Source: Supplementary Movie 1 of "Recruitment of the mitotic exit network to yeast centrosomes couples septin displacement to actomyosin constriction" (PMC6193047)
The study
The authors use Saccharomyces cerevisiae mutants to ask how the mitotic exit network (MEN), a kinase cascade that acts at spindle pole bodies (SPBs, the yeast centrosomes) and activates the phosphatase Cdc14, relates to septins and division at the bud neck.

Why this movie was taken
The cells overexpress the ubiquitin ligase Dma2 from a galactose-inducible promoter (GAL1-DMA2), which earlier work showed interferes with cytokinesis; they carry full-length BUD4. The SPB scaffold Nud1 is fused to a GFP-binding domain (Nud1-GBD), intended to tether an extra, plasmid-borne copy of Cdc14-GFP to SPBs. Left: transmitted light. Centre (red): Shs1-mCherry, a septin; septins assemble at the bud neck. Right (green): Cdc14-GFP. Galactose was added about 90 min before imaging in raffinose/galactose medium at 30 °C. One frame every 4 min, 121 frames; the printed clock (h:min) runs from 00:00 to 08:00. Scale bar 5 µm.

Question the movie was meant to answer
In these cells, where is Cdc14-GFP over time, and how do the septin signal and cell division behave?

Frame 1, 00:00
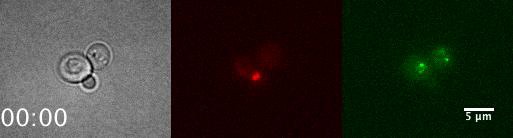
The large cell is already in a budded phase, probably S or G2. It carries a small bud, and Shs1-mCherry is concentrated at the neck between them, so a septin collar has formed; at this resolution it appears as a single spot. The adjoining cell has no visible bud and only faint, diffuse Shs1, consistent with G1, and may be the large cell's sister or daughter.

Normally the collar scaffolds the neck through bud growth. Cdc14 is held inactive in the nucleolus by Net1 until anaphase, when MEN signalling from the SPBs sustains its release. Mitotic exit follows, the collar splits into two rings, and the actomyosin ring contracts between them as the septum is built. Excess Dma2 is reported to ubiquitylate Nud1 and weaken recruitment of MEN factors, including Cdc14, to SPBs, so collars fail to split although cells still exit mitosis (PMC6545438). The experiment asks whether holding extra Cdc14 at SPBs changes septin behaviour and division.

Cdc14-GFP already forms compact foci in both larger cells, over a weak cellular haze. The unbudded cell has a sharp point beside a fainter patch, probably a tethered SPB and the nucleolus, and the large cell's bright focus may combine the two. Without an SPB or nucleolar marker, those identities are inferred. In a cell with so small a bud, SPB-bound Cdc14 would reflect the tether rather than anaphase release.

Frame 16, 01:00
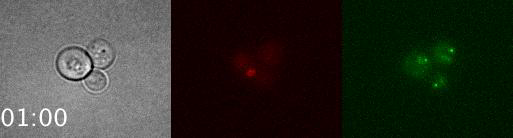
The large cell goes through anaphase and appears to leave mitosis. By 00:20 a sharp Cdc14-GFP focus sits near the neck, apart from a fainter patch. By 00:32 one focus is in the enlarged bud and another at the mother's far side, as expected if the spindle has elongated and carried an SPB into each. The patch has given way to diffuse signal, consistent with nucleolar release.

Shs1 stays strong at the neck through 00:36, falls to about a fifth of that within one frame by 00:40, and is no brighter than the cell's diffuse signal by 00:44, so the old collar comes apart, though any split into two rings is unresolved. By 01:00 a compact Shs1 spot reappears on the mother's side, slightly away from the old one, probably marking a new bud site. Fainter Cdc14 patches accompany the foci again, suggesting nucleolar recapture, while the foci persist, as tethering predicts. Mother and bud still touch, so completed cytokinesis is unproven. The neighbour stays unbudded.

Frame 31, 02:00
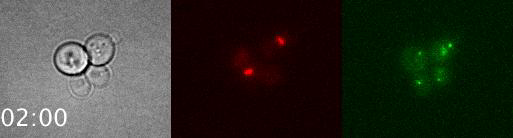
The mother has begun a second cycle and now appears to be in anaphase. Its Shs1 spot did mark a new bud site: the signal strengthens, a bud is clear there by 01:20, and it grows quickly. The bud forms beside the old neck, in keeping with axial budding, which Bud4 supports. A Cdc14-GFP focus stays near this neck until about 01:40; by 02:00 one focus lies in the bud and another deeper in the mother, as expected if the spindle has just elongated. Shs1 remains strong, so the collar has not yet come apart.

The neighbour leaves G1 too: Shs1 gathers at its cortex by 01:28, before a bud is visible at 01:40, and its Cdc14 focus ends up beside that site, probably as the SPB orients toward the bud. The first daughter remains unbudded without a septin spot, perhaps because small daughters need a longer G1. It still touches its mother, so rebudding shows the cycle continuing, not completed separation. Foci persisting in unbudded and small-budded cells further support tethering.

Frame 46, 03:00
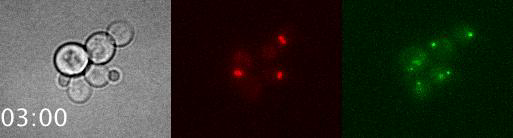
The mother completes a second mitotic exit and begins a third cycle, about 90 min after its last. Shs1 at its neck dims by 02:08 and is gone by 02:20, while a Cdc14-GFP patch returns, as expected for nucleolar recapture. A new Shs1 spot forms beside the old neck by 02:32, and a bud follows by 02:48. Excess Dma2 is therefore not visibly blocking collar disassembly here, although both daughters still touch the mother, so separation remains unproven.

The first daughter finally passes Start: Shs1 gathers from 02:08 and a bud emerges by about 02:32. This bud lies roughly opposite the mother, so it does not fit the axial pattern suggested earlier. The second daughter remains unbudded.

The neighbour enters anaphase. Its Cdc14 focus stays near the neck until 02:40, then foci separate between bud and mother body by 02:48 and reach opposite ends by 03:00, while the patch fades, consistent with nucleolar release. Its septin collar is still intact.

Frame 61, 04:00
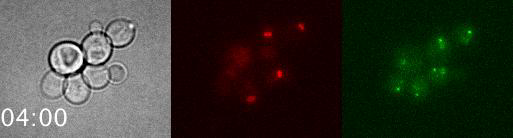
The colony goes through two more mitotic exits. The neighbour's Shs1 collar, intact at 03:00, is gone by 03:08. In the mother, Cdc14-GFP stretches through the neck by 03:44 and foci lie in bud and mother body by 03:52, as after spindle elongation; her third-cycle collar is still strong then, about half as bright at 03:56 and gone by 04:00. Collar loss thus still follows anaphase promptly despite excess Dma2, though all the cells stay in contact.

The neighbour and its daughter both gather new Shs1 by 03:40, about half an hour after collar loss; the neighbour's bud is clear by 03:52. The second daughter waited about 90 min, gathering Shs1 only by about 03:50. The neighbour's daughter looks larger at birth, so it probably reached Start size sooner.

All three daughters place septins opposite their mothers. That weakens the earlier axial reading: mothers rebudding beside old necks also fits a bipolar pattern, or disturbed axial cues.

The first daughter's bud grows slowly and its collar persists; its sharp Cdc14 focus and a broader patch, probably the nucleolus, both remain in the cell body, suggesting it has not entered anaphase.

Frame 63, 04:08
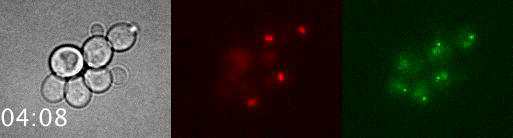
The cells mostly continue the phases they were in, with no new anaphase or collar loss. The neighbour's bud grows slightly beyond its intact Shs1 collar, and its sharp Cdc14-GFP focus now stands apart from a broader patch deeper in the cell. The neighbour's daughter shows a similar pair, with the focus near its Shs1 site, where a refractile tip is just starting to bulge from the cell, probably its emerging bud. Both fit a tethered SPB facing the bud site with Cdc14 otherwise held in the nucleolus, before anaphase.

The mother and her third daughter have not regathered Shs1 since collar loss. Broad Cdc14 patches are becoming more noticeable in both, probably as nucleoli recapture it. In the second daughter, still unbudded, the focus shifts closer to the Shs1 site, perhaps as its SPB orients.

The first daughter keeps one sharp focus and a broader patch nearer the neck. A retained nucleolar patch, with its collar intact, strengthens the view that it has not entered anaphase.

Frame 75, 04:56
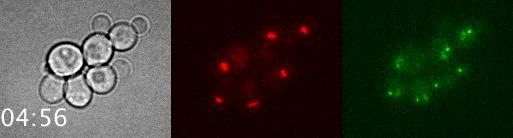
The first daughter finally enters anaphase. Its Cdc14-GFP stretches into a string of spots along the mother-bud axis by 04:48 and resolves by 04:56 into one focus in its body and one in its bud, while the broad patch disappears, as expected for spindle elongation with nucleolar release. This comes about 160 min after its Shs1 first gathered, and the collar is still intact, so the delay came before anaphase.

The third daughter and the mother leave G1. Shs1 gathers in the daughter by 04:32, roughly opposite her mother as in her sisters, and in the mother by 04:36, near the latest neck, strengthening since. The mother took about 36 min from collar loss, against about 12 min in earlier cycles, so her G1 or septin recruitment has slowed, for unknown reasons.

The neighbour's daughter is visibly budded by about 04:12, while the neighbour's bud enlarges before anaphase. The second daughter's Shs1 has become bar-like, perhaps a ring seen edge-on, yet no bud is clear an hour after it gathered; the bud may be delayed or out of focus.

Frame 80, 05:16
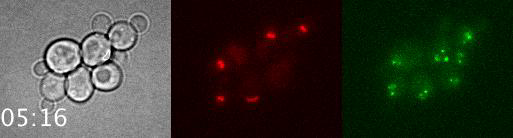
The first daughter leaves mitosis soon after its late anaphase. Its Shs1 collar is still bright at 05:00 but gone by 05:04, with a faint Shs1 haze in the cell body, as if the septins dispersed into the cytoplasm. Cdc14-GFP patches then re-form in both body and bud by about 05:12, beside persisting foci, consistent with nucleolar recapture and tethered SPBs. So even after a long pre-anaphase delay, collar disassembly is quick once anaphase occurs. After collar loss the bud swings toward the neighbour; the neck connection may have loosened, but crowding could also push it.

The mother's bud becomes clear, and the third daughter's is visible by 05:12, about 40 min after her Shs1 gathered. The second daughter's Shs1 broadens into a cortical arc, still without a clear bud after more than 80 min, so bud emergence may be impaired, though a bud above or below focus remains possible.

The neighbour shows several separate Cdc14 foci by 05:16, all in its body and with its collar intact. Duplicated SPBs on a short spindle plus nucleolar Cdc14 could explain this, but anaphase is not evident.

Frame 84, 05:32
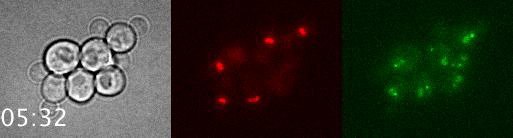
The system mostly spends this interval in bud growth and pre-anaphase, with the neighbour perhaps just entering anaphase at its end. All five Shs1 assemblies persist. The mother's bud expands noticeably past its intact collar, and the third daughter's bud grows slightly.

In the neighbour, Cdc14-GFP foci stay within about 1.5 µm of each other through 05:28, then by 05:32 one lies about 3 µm from the rest, near the side of the cell rather than in the neck. That is longer than a short metaphase spindle and would fit an elongating, still misaligned one, nearly two hours after Shs1 gathered, a delay resembling the first daughter's; one frame does not settle it.

The neighbour's daughter also changes. Its Cdc14 signal lengthens toward the neck by 05:28, with a sharp focus near the Shs1 spot by 05:32. This fits a tethered SPB and short spindle aligning with the bud, but no focus is clearly inside the bud.

The first daughter and its bud keep Cdc14 signals without regathering Shs1 about 28 minutes after collar loss, consistent with G1; they still sit together, so separation is unproven. The second daughter keeps its cortical Shs1 arc without a clear bud after about 100 minutes, which favours uncoupled septin recruitment and bud emergence, although a hidden bud remains possible.

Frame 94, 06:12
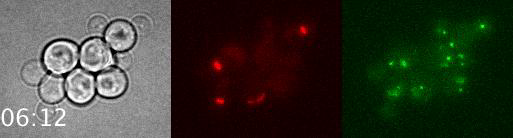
Two delayed cells now enter anaphase in turn, the neighbour first and then its daughter. In the neighbour, a Cdc14-GFP streak joins two foci obliquely across the body at 05:36; by 05:40 it runs from the far side right up to the collar, and by 05:44 one focus has passed into the bud. This fits a spindle that began elongating off-axis and then swung into the neck. By 05:52 sharp foci lie in the bud and at the body's far end. Its collar, strong at 05:44, is gone by 05:52, about 20 minutes after the foci first spread, and fainter Cdc14 patches then re-form near the foci, as expected for nucleolar recapture.

Its daughter aligned early, but its foci clearly spread only by 06:00. By 06:04 one is in the bud, with a hazy streak leading back to the body focus; by 06:12 the streak has gone, consistent with nucleolar release, while the collar remains. Again the delay precedes anaphase, and neither excess Dma2 nor the tether visibly prevents prompt collar loss in the neighbour.

The mother's bud enlarges without clear anaphase. The second daughter's Shs1 arc lengthens and looks uneven, still without a clear bud. The first daughter and its bud have not regathered Shs1 over an hour after collar loss.

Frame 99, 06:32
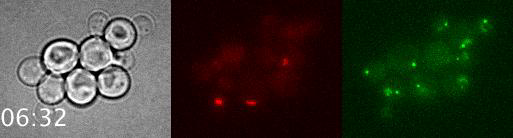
The mother goes through anaphase and its collar comes apart. By 06:16 one Cdc14-GFP focus already lies about 1 µm inside the bud while the body patch is drawn out behind it; by 06:20 the focus is deeper in the bud and the patch fades, and by 06:28 foci lie at opposite ends, consistent with spindle elongation and nucleolar release. Its Shs1 collar, still strong at 06:28, is gone by 06:32. That is nearly two hours after Shs1 gathered, so this cycle is slower than earlier ones, although the step from anaphase to collar loss remains about 16 minutes.

The neighbour's daughter loses its collar between 06:16 and 06:20, and Cdc14 patches later re-form beside its foci, as nucleolar recapture predicts.

The second daughter's Shs1 arc condenses into a short bar from 06:20, probably a septin assembly becoming more ordered, yet no clear bud appears. A faint new Shs1 spot strengthens where the neighbour meets the first daughter's bud; its timing suits the neighbour rebudding, but ownership is unclear. The third daughter keeps its collar, with two separate foci still in the body, so it appears pre-anaphase.

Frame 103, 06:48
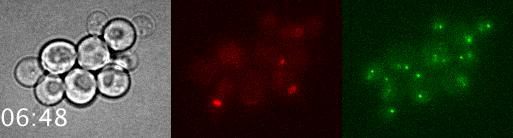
The second daughter now appears to complete a mitosis without a visible bud. Its Cdc14-GFP stretches across the cell by 06:36, and by 06:40 foci lie at opposite ends, one at the Shs1 bar, consistent with spindle elongation. The bar fades by 06:44, nearly three hours after Shs1 first gathered, and only a faint trace is left at 06:48. The focus by the bar is not visible at 06:44, probably having left the focal plane, and by 06:48 two separate foci lie apparently within the body. Probably both nuclei stayed there, although a hidden bud remains possible. Normally the spindle position checkpoint restrains MEN in that situation; tethered Cdc14 might bypass it, but this movie cannot show that.

The third daughter reaches anaphase by 06:48, about 135 minutes after its Shs1 gathered, with foci in its bud and at the body's far end and its collar intact.

The first daughter begins another cycle: Shs1 gathers from about 06:40, some 95 minutes after collar loss, away from its previous bud. Cdc14 patches return beside the foci in the mother's bud, suggesting nucleolar recapture. The Shs1 spot beside the neighbour persists, and a small refractile protrusion appears just beyond it, probably an emerging bud.

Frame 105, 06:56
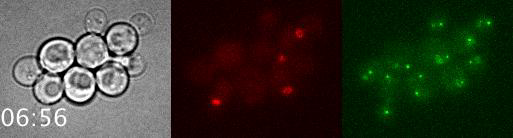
The neighbour is budding and its daughter prepares a new bud, while the third daughter remains in late anaphase. The unclaimed Shs1 spot belongs to the neighbour: a refractile protrusion extends from that cell's tip past the spot and grows as the first daughter's bud shifts away, and a sharp Cdc14-GFP focus inside the neighbour lies close to the spot, beside a broader patch.

In the neighbour's daughter, faint Shs1 condenses about half an hour after collar loss and resolves by 06:56 into a small ring, with no bud yet. The first daughter's Shs1 also looks ring-like, still without a clear bud.

In the third daughter, Cdc14 forms a streak between foci in body and bud at 06:52 that fades by 06:56, consistent with spindle elongation and nucleolar release, while its collar remains intact.

The last trace of Shs1 in the second daughter is gone by 06:52, and it keeps two separated Cdc14 foci in its body.

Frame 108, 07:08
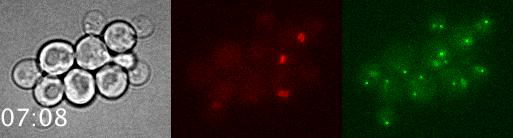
The third daughter leaves mitosis. Its Shs1 collar is still strong at 07:04 but only a trace remains at 07:08, about 20 minutes after anaphase became evident. A broader Cdc14-GFP haze now surrounds the focus in its bud, consistent with nucleolar recapture beginning while the tethered SPB keeps its signal. Once again, the long pre-anaphase phase ends in abrupt collar disassembly.

The neighbour's new budding cycle advances. Its Shs1 strengthens at a narrow neck, and a pear-shaped bud expands beyond it between adjoining cells. Crowding probably contributes to its shape.

The first daughter's Shs1 ring changes to a short bar by 07:08, probably because its ring is now seen more edge-on. It and the neighbour's daughter still show no clear bud. The mother and second daughter have not regathered Shs1, and separation remains unproven throughout the cluster.

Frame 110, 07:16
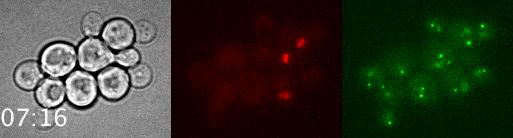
The third daughter finishes mitotic exit: the last trace of Shs1 at its neck is gone by 07:12, leaving only diffuse signal. Fainter Cdc14-GFP patches beside the foci in its body and bud fit continued nucleolar recapture with Cdc14 still tethered at the SPBs.

In the second daughter, the two Cdc14 foci stay well apart through 07:12, then lie close together within the same body at 07:16. If both mark SPBs, two nuclei may have drifted together once the spindle disassembled. That would fit mitosis without a bud, but one frame cannot rule out movement in depth, and it does not show nuclear fusion.

The neighbour's pear-shaped bud grows and rounds beyond its intact collar, while its Cdc14 foci remain in the body, so it looks pre-anaphase. In its daughter, a sharp focus now stands apart from a broader patch and lies beside the Shs1 assembly, probably a tethered SPB facing the bud site. That cell and the first daughter keep strong Shs1 but still show no clear new bud.

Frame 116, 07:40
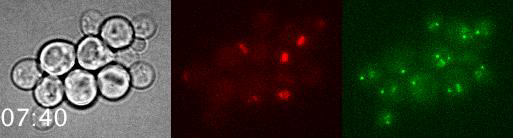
Several cells start new cycles, and none shows clear anaphase or collar loss. The mother regathers Shs1 from about 07:28, nearly an hour after collar loss, and it strengthens into a bar on the side facing the neighbour. Her G1 or septin recruitment therefore keeps slowing. Her latest daughter and a small daughter beside the neighbour's daughter also gain faint Shs1 at their outer edges.

The second daughter regathers weak Shs1 by about 07:28, some 35 minutes after losing it. Its apparently budless mitosis was thus followed by a fresh cycle, as expected if it truly exited mitosis. Only one sharp Cdc14-GFP focus is obvious by 07:40; the other may overlap it or lie out of focus.

The neighbour's daughter shows a small bud by about 07:30, projecting sideways from its edge at the Shs1 site. The first daughter's Shs1 looks ring-like again, still without a clear bud after an hour. The neighbour keeps its collar and its Cdc14 foci in the body, consistent with pre-anaphase.

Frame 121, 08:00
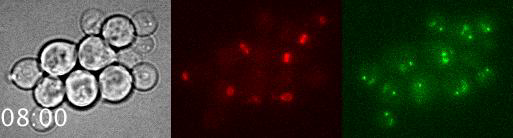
The cluster ends the movie starting new cycles, with no clear anaphase or collar loss. Shs1 newly gathers in the third daughter from 07:56, about 45 minutes after collar loss, on a side away from her last bud. Shs1 strengthens in the mother's latest daughter, where a tiny bump by 08:00 is probably an emerging bud, and in the small daughter beside the neighbour's daughter, whose own bud enlarges past its intact collar.

The neighbour's Cdc14-GFP foci draw closer together but stay in its body, so it is probably still pre-anaphase. The first daughter keeps broad Shs1 without a clear bud after about 80 minutes, and the second daughter's Shs1 stays weak.

Overall, Cdc14 foci persist through most of the cycle, as tethering predicts, and collars repeatedly vanish within about 20 minutes of anaphase, before the same cell gathers new septins. Repeated cycling alone is not evidence of rescue, because cells with excess Dma2 and no tether also exit mitosis and rebud; what they reportedly fail to do is clear the old collar before building a new one (PMC6545438). Timely clearance here therefore fits rescue by tethered Cdc14, but this movie has no untethered control, and the cells' continued contact leaves completed separation unproven.

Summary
Budding yeast assemble a septin collar at each bud neck, elongate the spindle through it, then split it as MEN-activated Cdc14 drives mitotic exit. Here sharp Cdc14-GFP foci, probably tethered SPBs, persist through most of the cycle beside fainter patches, probably nucleolar. The patches usually fade in anaphase and later return.

The large mother cell loses its Shs1 collar by about 00:44, 02:16, 04:00 and 06:32, soon after foci reach mother and bud, and regathers Shs1 each time. The neighbour loses its collar by 03:08 and 05:52. Later daughters follow, with anaphase at about 04:48 (first), 06:04 (neighbour's daughter) and 06:48 (third). In all these divisions the collar goes about 12 to 20 minutes after anaphase becomes visible, however long the cell waited beforehand. The second daughter apparently completes mitosis without a visible bud, losing Shs1 by 06:52.

By 08:00 two cells and a small bud have become a cluster still in contact, with septins gathering for new cycles. Cycles lengthen mainly before anaphase and, in the mother, also before septin recruitment.

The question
The movie answers partly. Cdc14-GFP lies in foci in unbudded, budded and anaphase cells (00:00, 04:00, 06:56, 08:00), as tethering predicts, although no SPB marker confirms their identity. Septin collars stay intact until anaphase, then fall to the cell's diffuse level within one to three frames (00:36–00:44, 05:00–05:08, 06:28–06:32, 07:04–07:12), and the same cell gathers new Shs1 only afterwards. With excess Dma2 and no tether, cells also exit mitosis and rebud, but reportedly build the new ring while the old one persists (PMC6545438). Timely collar clearance, rather than cycling itself, is therefore the sign that fits rescue.

Split rings normally persist until the next cycle, which needs Bud4 (PMC11433133). No such paired rings are resolved here; they may be too dim, or the collar may disassemble outright. Clearance either way is reported to allow actomyosin ring constriction (PMC6545438). Completed cytokinesis is not shown, because neither the actomyosin ring nor membrane closure is marked, and confirming rescue needs GAL1-DMA2 cells without the tether.

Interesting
1. Later cycles slow before anaphase: from Shs1 gathering to anaphase the mother takes about 60, 70 and then 100 minutes, and the first daughter about 160. Excess Dma2, early Cdc14 activity, a morphogenesis or spindle checkpoint, or light damage could contribute. In the neighbour, the spindle apparently began elongating off-axis and then swung into the neck (05:32–05:44). I am fairly sure of the delay, not its cause. Test with uninduced and untethered controls, lower light, and *swe1Δ* or *mad2Δ*.

2. The second daughter's Shs1 forms a bar and arc, then a bar again, and disappears after Cdc14 foci separate within one body (03:52–06:52). Septin recruitment may have uncoupled from bud growth, and mitotic exit may have bypassed the spindle position checkpoint. Confidence is moderate to low, since a bud could be out of focus and one focus briefly vanishes at 06:44. Test with z-stacks, tubulin and histone markers, and *bub2Δ* or catalytically dead tethered Cdc14.

3. Daughters often place their first Shs1 opposite their mothers (02:08–04:32), although haploids normally bud axially. The cells may be diploid, or their axial cues may be disturbed; split septin rings are proposed to supply such a cue (PMC6545438), so rings lost too early could matter. Confidence is moderate. Test ploidy, bud scars and Bud4 localization.

